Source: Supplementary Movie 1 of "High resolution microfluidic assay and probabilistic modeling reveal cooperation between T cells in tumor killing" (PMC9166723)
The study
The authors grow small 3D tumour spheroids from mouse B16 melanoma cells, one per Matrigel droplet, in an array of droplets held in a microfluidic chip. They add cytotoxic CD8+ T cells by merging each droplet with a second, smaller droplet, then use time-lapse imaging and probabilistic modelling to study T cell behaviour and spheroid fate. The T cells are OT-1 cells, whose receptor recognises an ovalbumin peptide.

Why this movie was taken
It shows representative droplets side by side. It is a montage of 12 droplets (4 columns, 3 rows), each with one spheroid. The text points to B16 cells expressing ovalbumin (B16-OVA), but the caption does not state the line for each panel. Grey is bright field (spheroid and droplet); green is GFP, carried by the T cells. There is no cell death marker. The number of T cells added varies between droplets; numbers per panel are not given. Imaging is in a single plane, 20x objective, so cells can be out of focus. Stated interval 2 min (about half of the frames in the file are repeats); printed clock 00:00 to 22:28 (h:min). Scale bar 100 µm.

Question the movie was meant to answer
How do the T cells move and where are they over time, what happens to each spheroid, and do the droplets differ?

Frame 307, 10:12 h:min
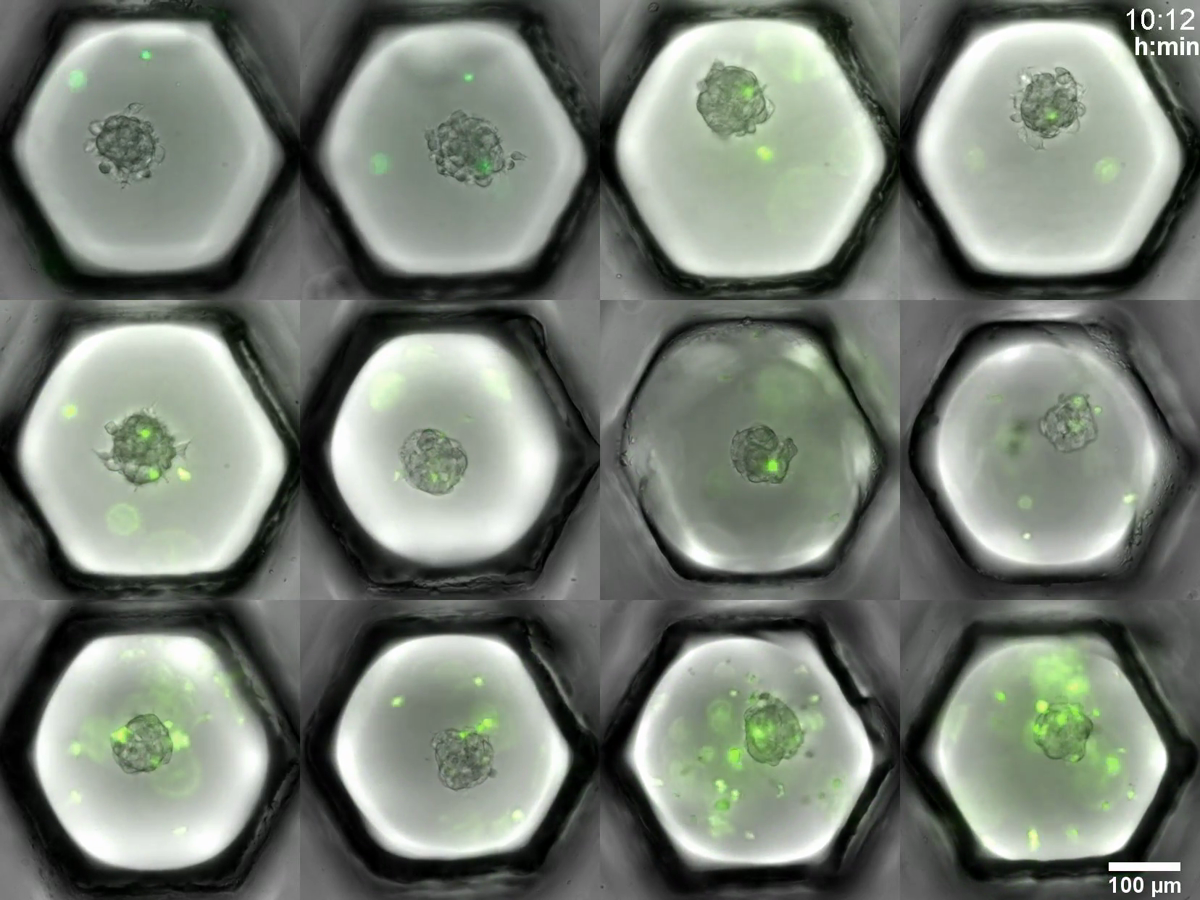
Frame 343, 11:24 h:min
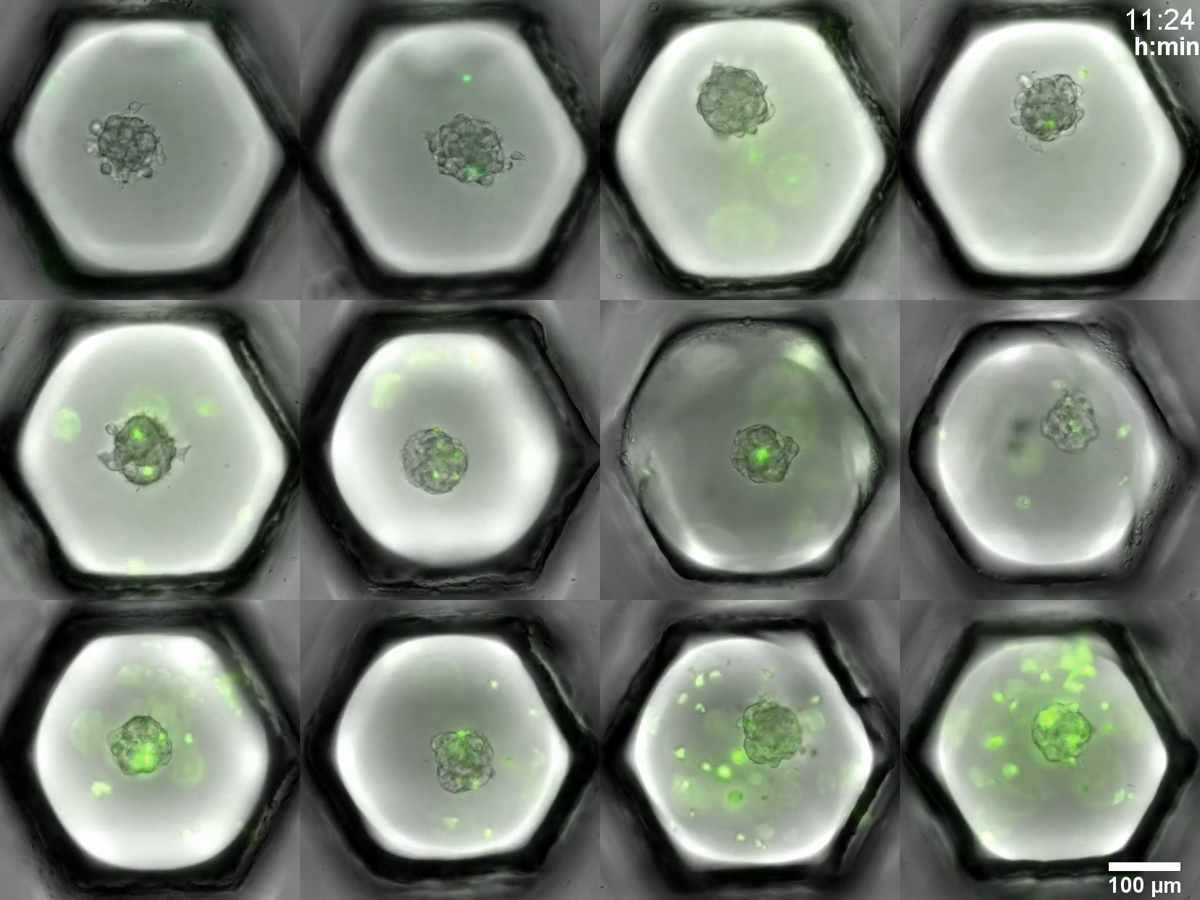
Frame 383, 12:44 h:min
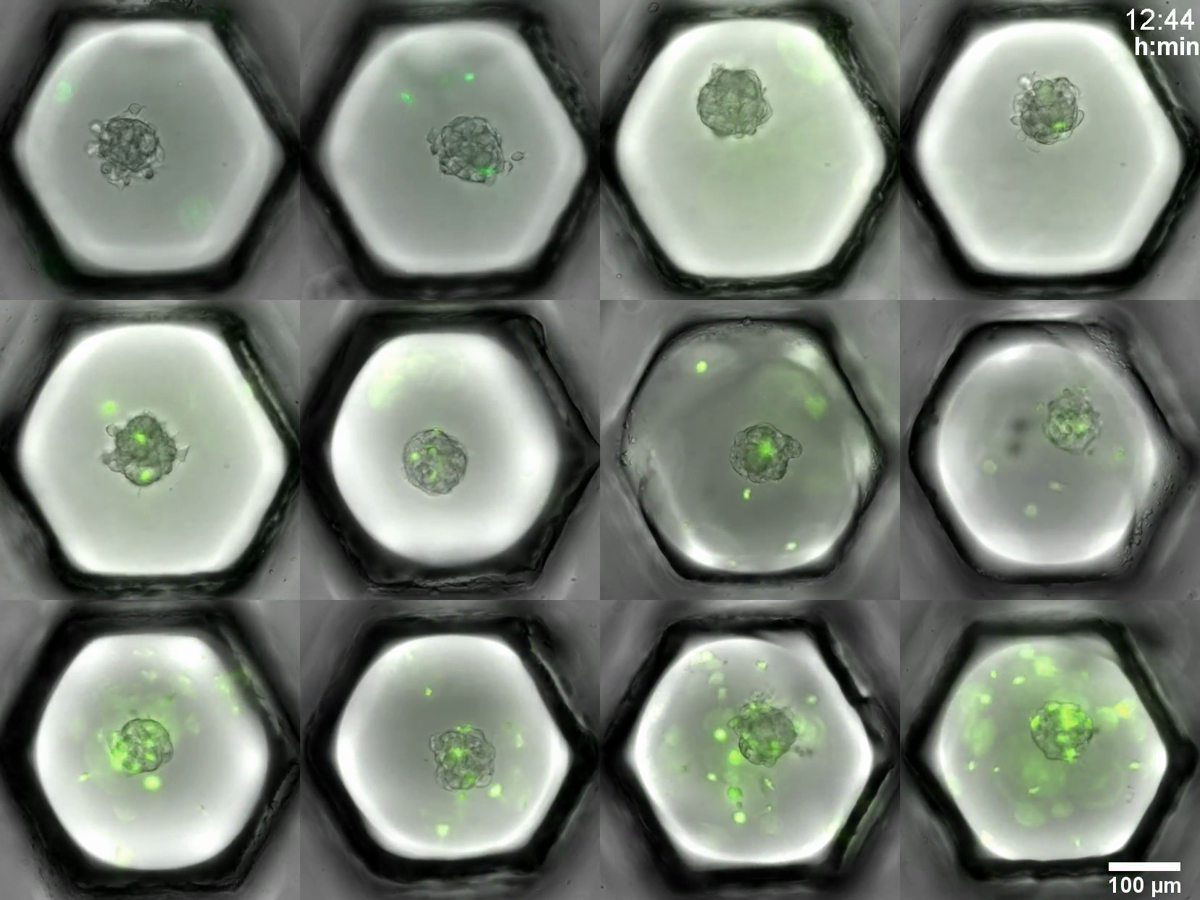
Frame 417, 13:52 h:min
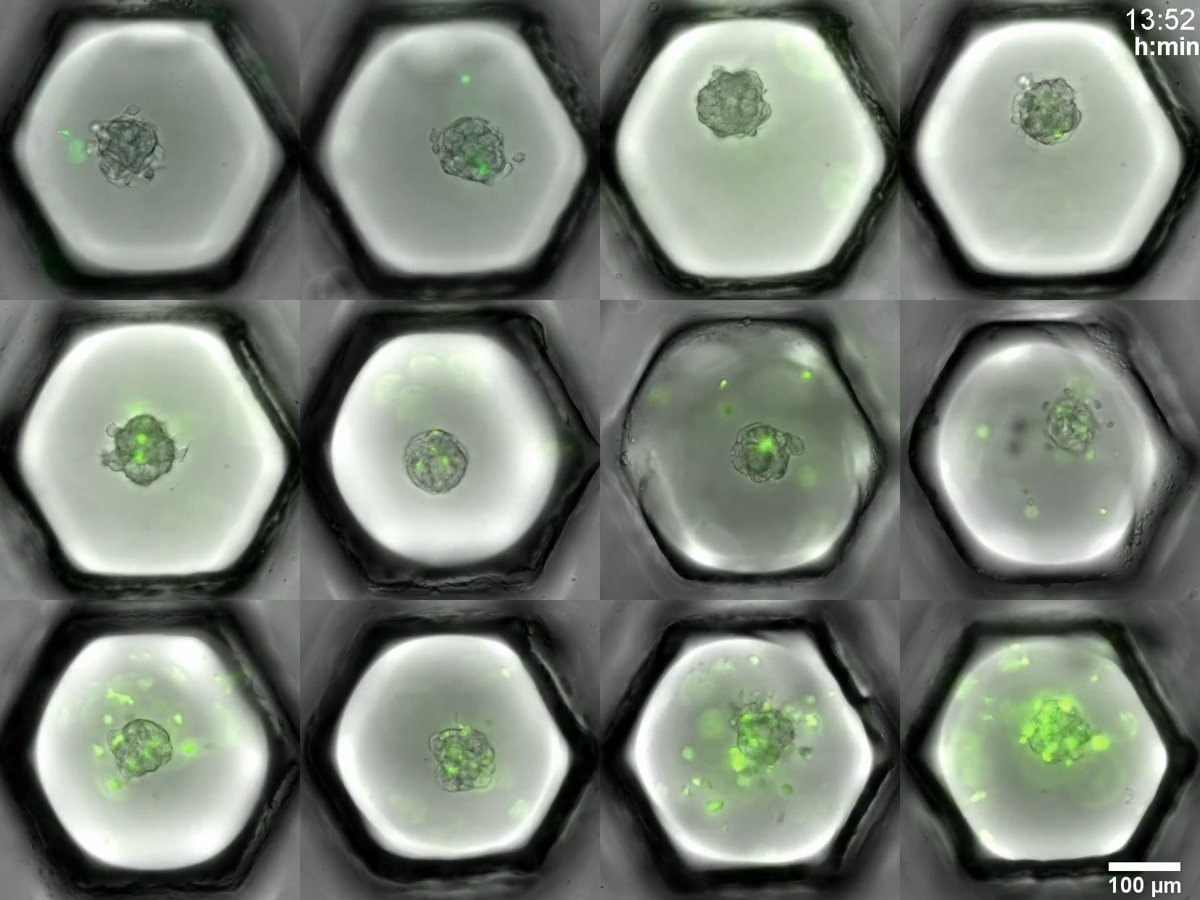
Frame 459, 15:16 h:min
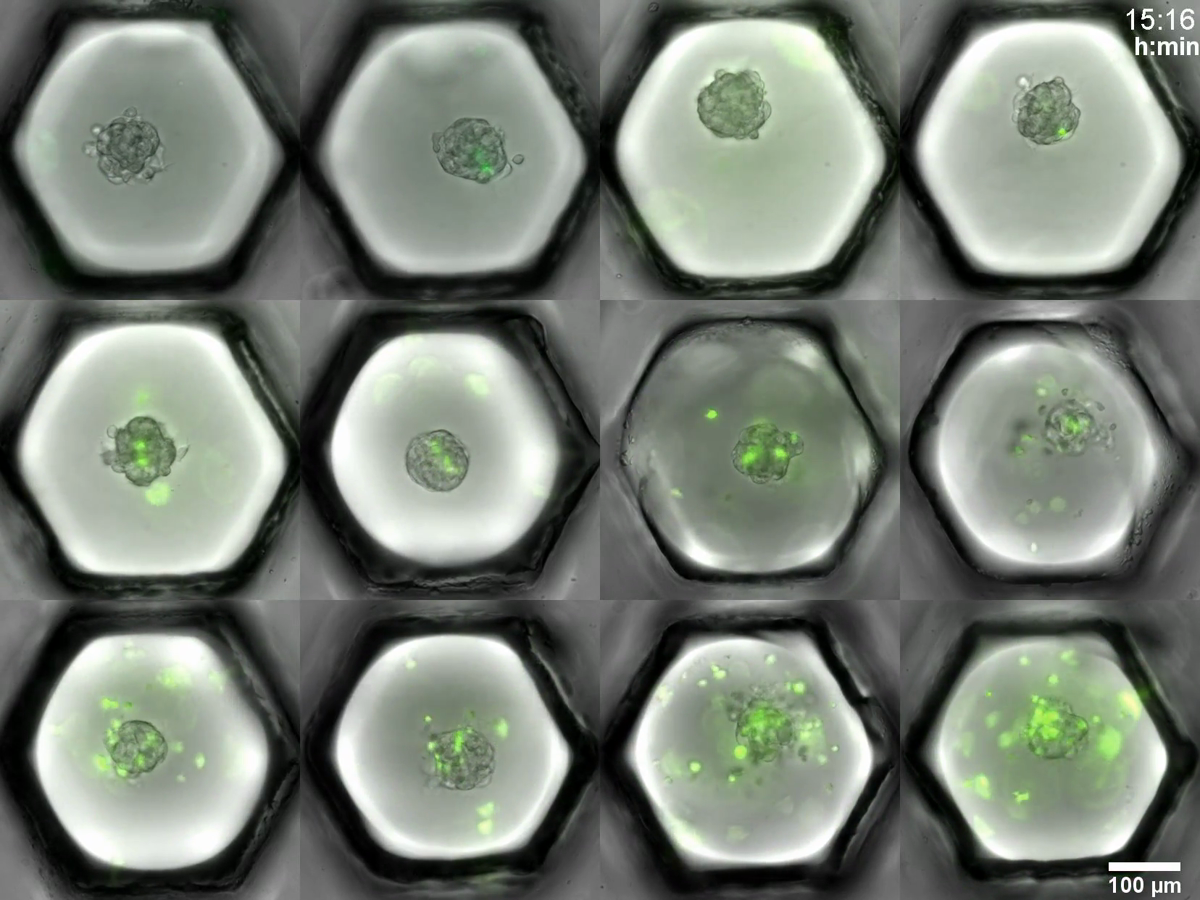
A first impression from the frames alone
Tumour cells are often shed on the side away from the densest T cells. Seen: in the third bottom-row droplet at about 09:00-12:48 much of the GFP is on the lower-left side and in the gel beyond it, while the first bodies stand at the upper edge and off the opposite flank. In the second, bodies trail from the upper side by 18:16 beside a GFP-rich lower core. In the richest, at 18:16-20:08, dark bodies separate on the flank opposite the main GFP mass. Local contact killing would simply predict shedding under the T cells. Inference: T cells may leave killed cells and move to living ones, a T cell mass may push tumour cells out of the far side, or soluble factors may act at a distance. T cells may also simply hide bodies on their own side. The second bottom-row tumour is a partial exception, since T cells gathered at its upper edge at about 10:00, long before bodies left there. That favours T cells moving on.

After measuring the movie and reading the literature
Tumour debris opposite T cells: mostly an after-picture
In two of three named droplets the tumour debris later seen opposite the T cells came off where T cells were gathered, and the T cells then shifted away within about 1-3 hours, while in the third the first debris came off a side with few T cells and the cause there is unknown.

The weak points come first. A pooled test of angle against time lag does not settle the question: the apparent same-side bias (1.12-1.18) falls to 1.02-1.03 without the second droplet once all GFP-bearing pixels are removed. Cause cannot be tested in this movie, which has no death marker, one focal plane and no tracked killer cells.

What is seen differs between droplets. The second is clear. At 16:56 its upper-right sector held 2.07 times the mean GFP, against 0.41 opposite. Dark bodies appeared there between 17:08 and 17:12. GFP then moved; by 19:36 the sector had 0.77 against 1.50. At the quoted 18:16 it had not yet reversed. In the fourth, the left side was GFP-rich (1.47 against 0.78) as it loosened at about 15:30 and poor by 18:56, but this rests on a broad sector and is lost under the strict pooled test. So in 2 of 3 named droplets the opposite arrangement is an aftermath.

The third goes the other way. Its first clean bodies lie at the top and upper right (99% of new GFP-free area at frames 330-400), where the top sector held only 0.59-0.68 of mean GFP while the lower left held 1.5-1.8. An almost immobile GFP object makes up 32% of that lower-left signal, and small T cells had visited the top edge. The first reader is right about this droplet; why is open. The bottom-left droplet, not named by the reader, is also slightly opposite (0.90-0.92).

Movie 5 supplies a death marker for one spheroid: T cells gather at the lower left, caspase rises there later, and bodies leave there. Movie 3's OVA spheroid is weakly same-side and its WT spheroid does not fragment.

Local shedding followed by T cell redistribution is my best account, at about 65%. That T cells leave because their targets died, or go on to kill others, is inferred. Pushing from the far side fits poorly in the second and fourth droplets; action at a distance and unseen T cells both remain possible in the third.

The paper already reports a median of three CTLs within 30 um of the first fragmentation (Fig. 5b, N=31) and frequent detachment (Fig. 3). Fig. 4a shows a fragment with CTLs elsewhere. CTLs moving between B16/OVA targets are known (PMC8410835). Little is new.

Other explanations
Few or out-of-focus T cells did the third droplet's first shedding: about 50% for that droplet; small T cells are seen at its top edge earlier, but they were not tracked to the shed cells.
Soluble factor or delayed death at a distance: about 20% for the third droplet, about 10% overall. WT spheroids do not fragment, which does not exclude a factor that acts only on OVA cells. Not testable here.
T cell mass pushing cells from the far side: about 5%; GFP was on the shedding side in the second and fourth droplets; not excluded in the third.
GFP hides bodies on its own side: about 15%. Bright field is legible under GFP in the red and blue channels, but out-of-plane bodies can be missed.
No relation of angle beyond chance in most droplets: about 20%; supported by the strict test without the second droplet (1.02-1.03).
Lateral drift or repeated frames: excluded; focus change not excluded.

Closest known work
PMC9166723 (opened, source): same movie, CTL clustering at the first fragmentation site (N=31) and detachment rates. Left over: the redistribution of GFP after shedding, seen here in 2 of 3 droplets.
PMC8410835 (opened, passages): nearest other paper. OT1 CTLs and B16F10/OVA; many CTLs transit between tumour cells, hits add up, some kill neighbours in series; CTLs can also stay with dead bodies. Differs: individual target cells, not angle of shed bodies on a spheroid.
PMC4979520, PMC7614748 (abstracts only): detachment from a target as a step of serial killing.
PMC11225608 (opening of abstract only): bystander killing by CAR-T cells.
New here: only a description of aftermath in a few droplets, not a new principle.

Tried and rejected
My first pooled test looked like a firm same-side bias. It used a misplaced sphere mask for the third droplet and could count T cells as bodies. Redone with the right mask, leave-one-out and removal of GFP-bearing pixels, it is weak to absent outside the second droplet, so I no longer use it as support beyond showing no pooled opposite bias. The third droplet's first 2.3 h looked same-side (1.42-1.62), but that was driven by GFP-bearing material at the lower left and is rejected. The intact middle-row second droplet gave almost no body area outside the small late rise, a negative control for detection. Texture cannot tell a tumour body from a dead T cell without GFP.

